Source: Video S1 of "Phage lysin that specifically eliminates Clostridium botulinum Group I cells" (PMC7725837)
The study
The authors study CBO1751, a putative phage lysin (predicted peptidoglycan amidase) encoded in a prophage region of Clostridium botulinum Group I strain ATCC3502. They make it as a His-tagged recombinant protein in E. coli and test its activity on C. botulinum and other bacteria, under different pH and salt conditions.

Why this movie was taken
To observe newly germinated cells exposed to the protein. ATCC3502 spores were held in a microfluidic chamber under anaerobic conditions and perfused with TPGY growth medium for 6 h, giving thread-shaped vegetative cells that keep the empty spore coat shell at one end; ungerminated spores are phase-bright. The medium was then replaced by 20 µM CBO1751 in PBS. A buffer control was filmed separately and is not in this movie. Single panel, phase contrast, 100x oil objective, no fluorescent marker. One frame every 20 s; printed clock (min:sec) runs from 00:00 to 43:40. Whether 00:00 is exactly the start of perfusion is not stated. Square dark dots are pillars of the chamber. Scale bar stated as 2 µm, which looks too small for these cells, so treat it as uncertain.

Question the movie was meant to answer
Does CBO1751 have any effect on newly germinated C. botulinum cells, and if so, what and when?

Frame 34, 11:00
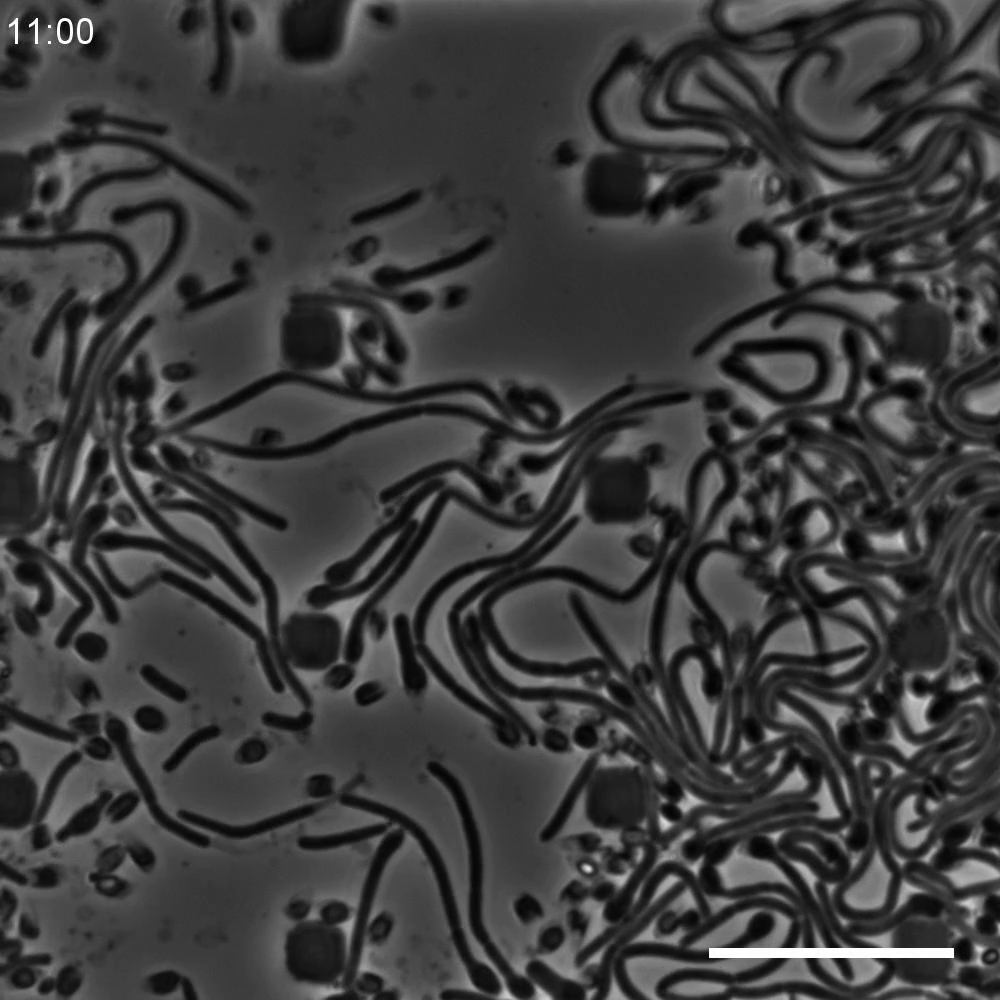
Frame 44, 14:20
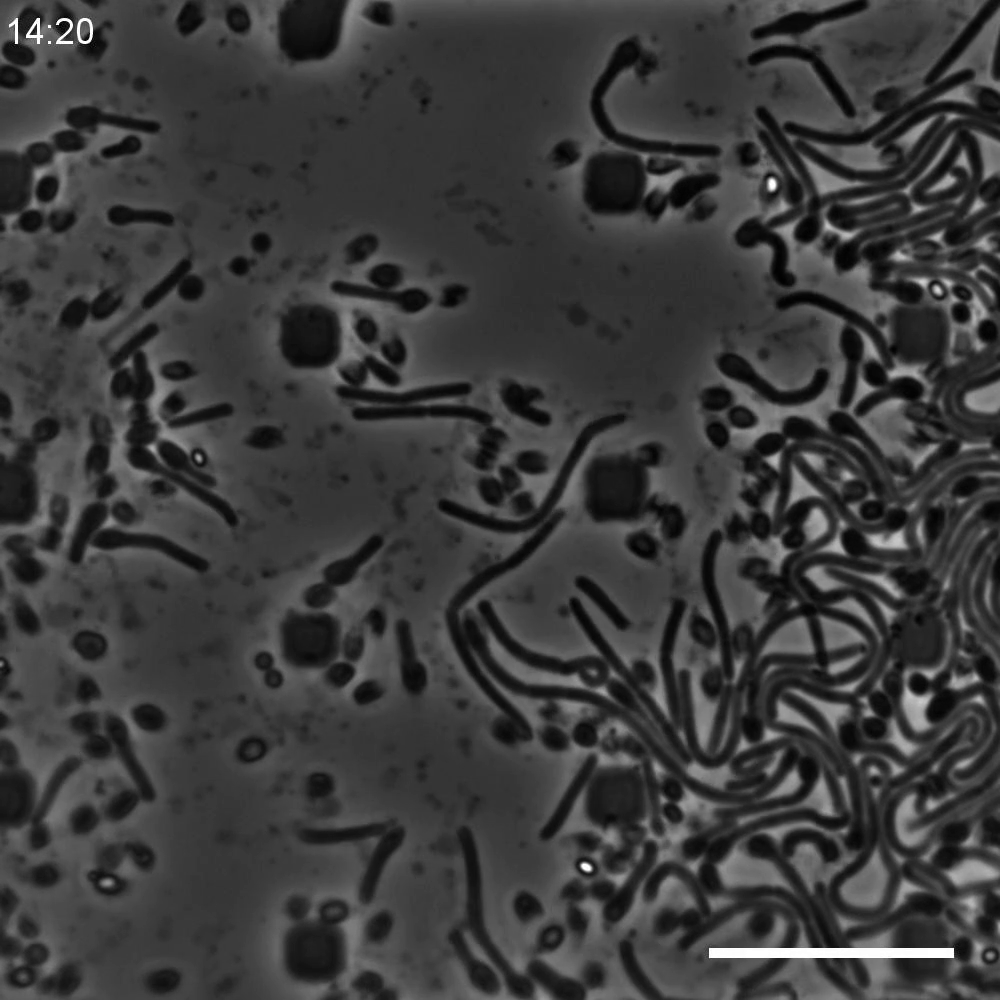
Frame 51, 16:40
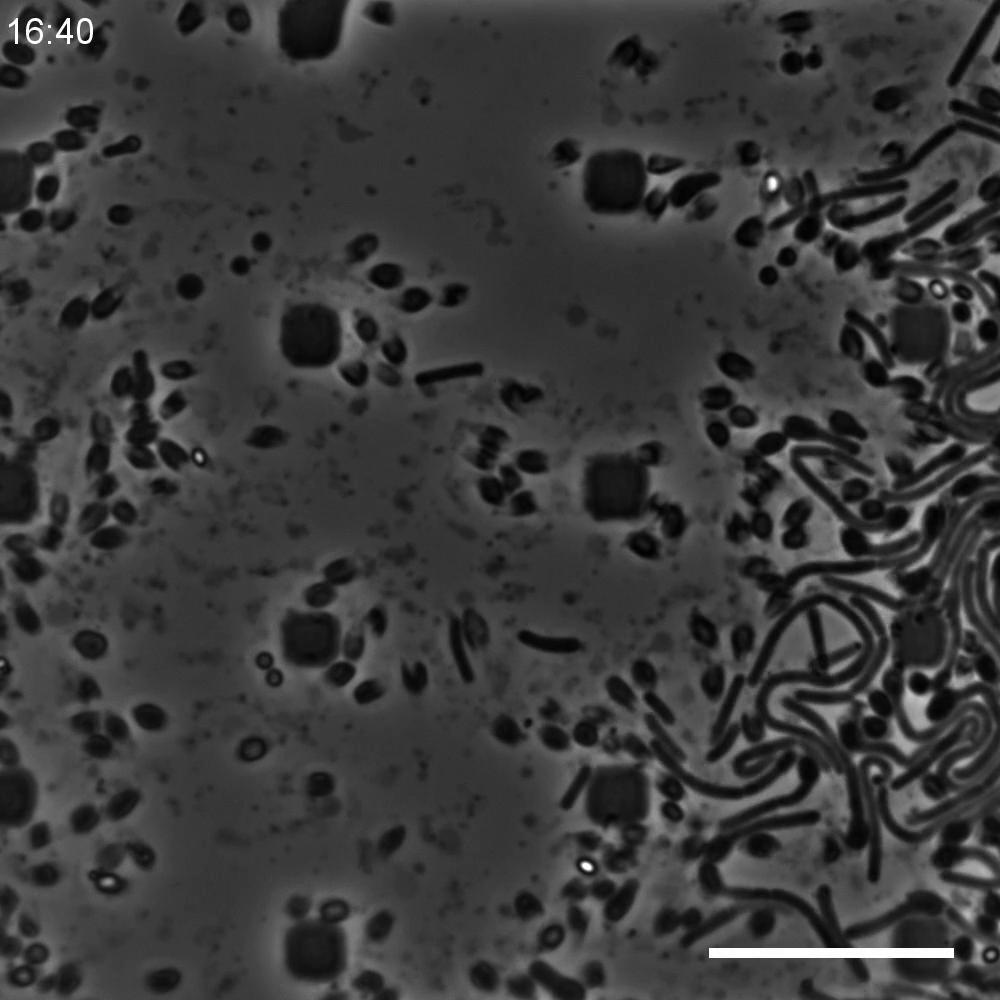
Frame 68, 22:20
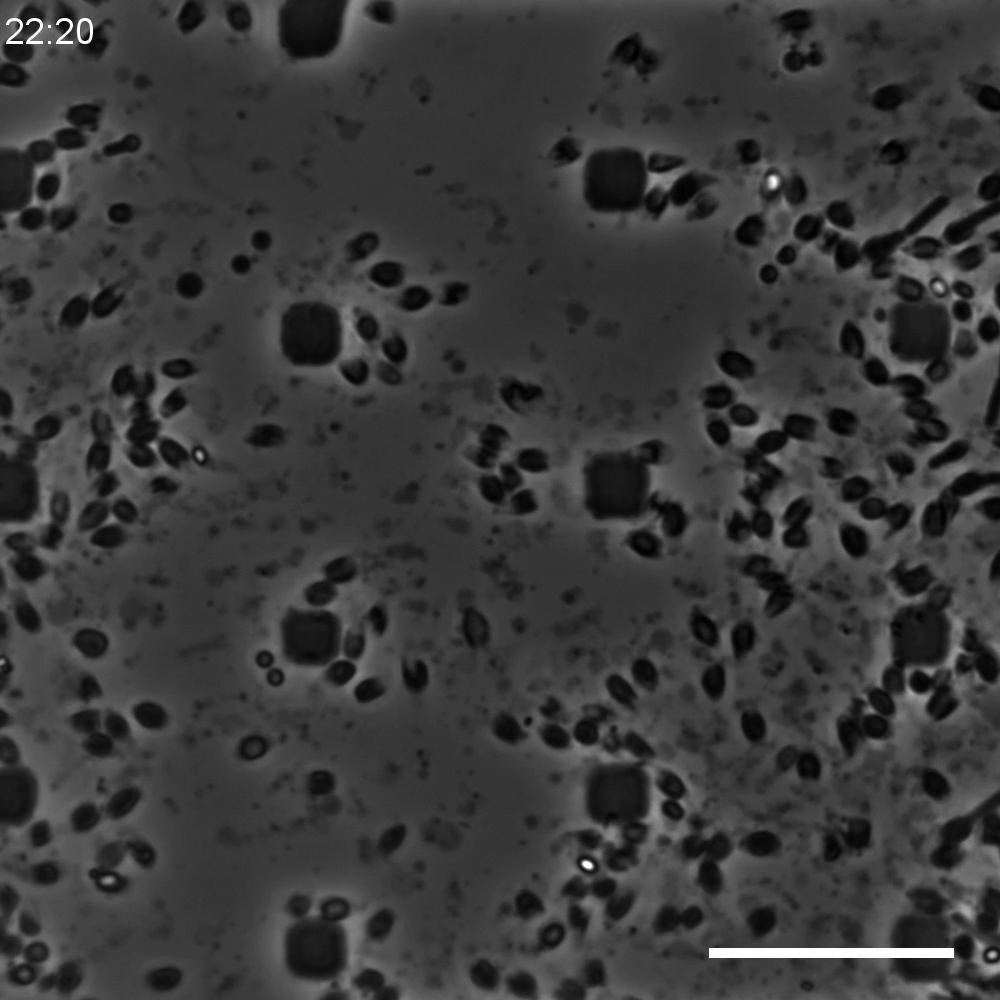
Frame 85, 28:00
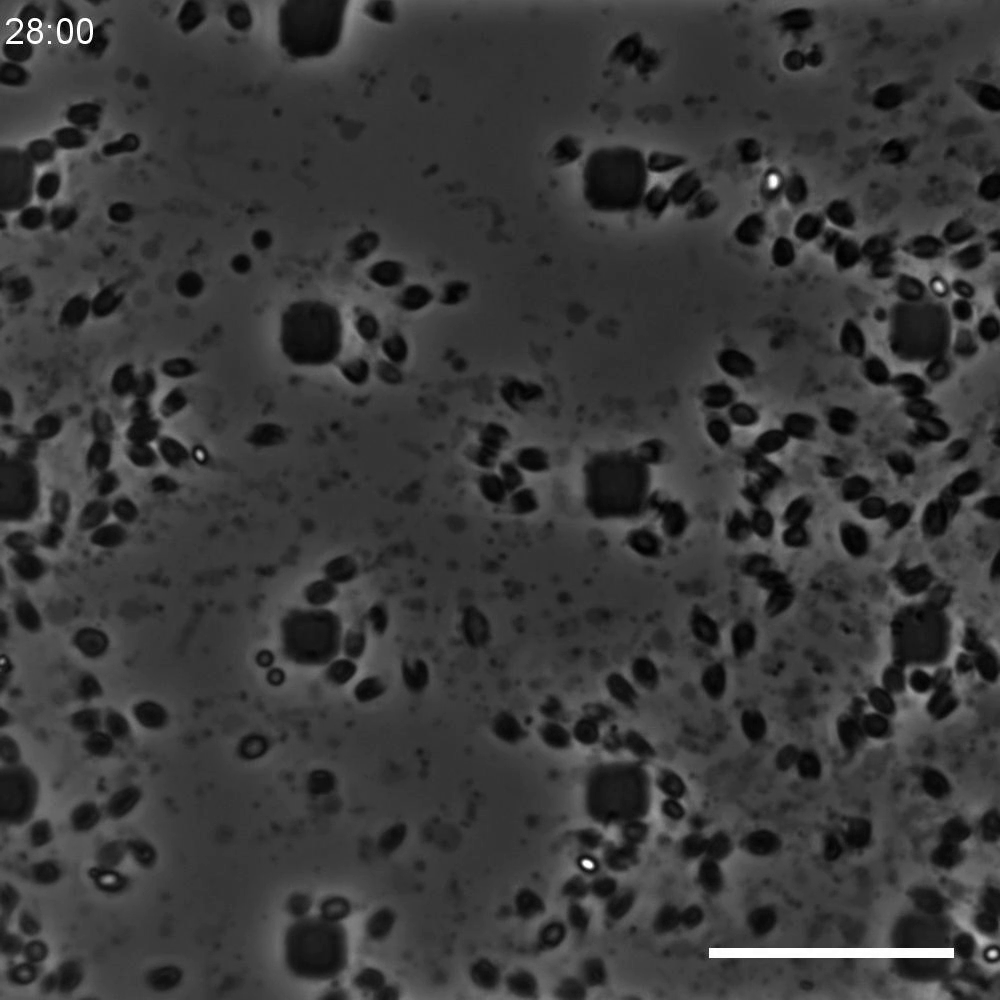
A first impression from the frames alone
Two spheres from one cell apparently fuse more than ten minutes after losing rod shape. Seen: the curled cell is replaced by two dark spheres between 15:00 and 15:20. They stay dark, move together, form a dumbbell by 26:00 and become one larger rounded body by 26:40. An earlier pair from the large loop's tail merges at 10:40 to 11:00. Established: intact peptidoglycan prevents membrane fusion, and deliberate protoplast fusion usually needs a fusogen. Inference: the wall is lost over at least part of each surface and the membranes remain sealed and fluid. Another possibility is that the two bodies never fully separated and a membrane neck between them relaxed.

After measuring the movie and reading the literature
Two lysin-made bacterial spheres merge into one
In one case, a bacterial thread attacked by a wall-cutting enzyme became two dark balls that looked separate for about nine minutes and then merged into one larger ball, although a membrane thread too thin to see may have joined them all along.

One event is real; its cause is not settled. The test that would settle it, a membrane dye with bleaching of one sphere, cannot be run on a phase-contrast movie, and the image test I could run is inconclusive and leans slightly against full separation.

When the lysin reaches this field most filaments break up, but a few leave dark round bodies. At 15:00 a short curled cell protrudes from its coat shell; at 15:20 two spheres about 18 px across have replaced it. They touch for two frames, then sit apart for 29 frames with a bright gap between them. From 25:20 they close, form a dumbbell and a teardrop, and are one ovoid by 26:40. The final area, 447 px against 257 for each parent, lies between conserved volume (408) and conserved membrane area (514), and the short axis exceeds either parent's width. Stacking, drift and focus do not explain this.

How common is it? I followed three neighbouring pairs of round bodies: one merged. Of the two that touched, one merged. The other touching pair sat closer than the target pair just before merging, yet stayed two for half an hour, its centres turning pale. A looser search of 29 candidate sites found no second coalescence, and the first reader's earlier pair is too blurred to count.

Coalescence suggests membranes no longer held apart by wall at the contact. That the bodies are protoplasts, and that their contents mixed, is inference. Fusion of separate protoplasts competes with opening of a thin neck left when the filament rounded up. Several measurements favour the neck: common parent, first contact, nearly constant spacing, an upper sphere stretched towards its partner, and a gap about 11 grey levels darker than a no-thread model. That model errs by about 7 elsewhere, so it excludes a thick thread but not one of about 1 px. The product's slow rounding, over about six minutes, also argues against a simple free vesicle.

In the passages read, the paper describes lysis only; Fig. 4 stops at 25:00, before the merger. The control image, Fig. S3, could not be opened. The protein stock held 50% glycerol and 500 mM NaCl, which may protect some protoplasts; the carry-over is unknown. L-form fusion by centrifugation or chemicals is known, and so are lysin-made wall-less cells whose blebs stay connected for a time. What remains new is one watched, unaided coalescence in C. botulinum, with separation unproven.

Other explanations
1. Residual thin neck that opened: about 50%. For: see above; a 1 px thread fits the gap residual. Against: no thread seen, gap bright for 29 frames.
2. Fusion of two fully separated protoplasts: about 35%. For: resolved gap, closure over about 1 min, near-summed volume. Against: one event only, 1 of 2 touching pairs, no known fusogen, the neck evidence.
3. Tight adhesion without one shared compartment: about 10%. For: the ovoid takes about 6 min to round, slower than expected of a free fluid vesicle (established physics), though residual wall, viscous contents or sticking to the next coat shell would also do this. Against: teardrop stage, no cleft after frame 79, near-round final outline.
4. Stacking in depth or loss of one sphere: under 3%. Final area is 1.74 times one sphere and final minor axis 22.8 px. No focal stack exists.
5. Drift, focus or splice artefact: under 2%.

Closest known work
Nearest: PMC9430406 (opened). Wall-less bacterial L-forms fuse when centrifuged or given PEG (best about 1 per 100,000 cells) or lipopeptides; fluidity matters. Same: merging of wall-less bacteria. Differs: other organism, deliberate induction, two marked strains, scored by selection. Left as new: one watched, unaided coalescence of two lysin-made bodies from one C. botulinum filament, with separation unproven.
PMC9981463 (opened): phage endolysins make Listeria and Enterococcus wall-less under osmotic protection, and the growing bleb stays connected before scission. Same: lysin-made wall-less bodies, and a precedent for a lingering neck. No merging in the passages read.
PMC7468208 (opened; only the abstract passage was returned) and PMC10865971 (not opened, abstract): fusion between two other Clostridium species in coculture; no lysin.
PMC8844932 (opened): B. subtilis DynA tethers and fuses membranes; relevance here untested.

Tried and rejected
Strict merge search, frames 20-131: 2 hits, the target and one contact-only pair. Looser search: 29 sites, 1 true coalescence. Both searches miss events in crowded or blurred regions, so 1 is a minimum, not a rate. A first crop used swapped coordinates and was redone. The earlier pair at 10:20-11:00 was rejected as a repeat. Tether tests: stretched contrast, edge radius against angle and cross-gap profiles, then a rendered model with injected threads; the last weighs slightly towards a thin neck but is inconclusive. The Fig. S3 image could not be opened.

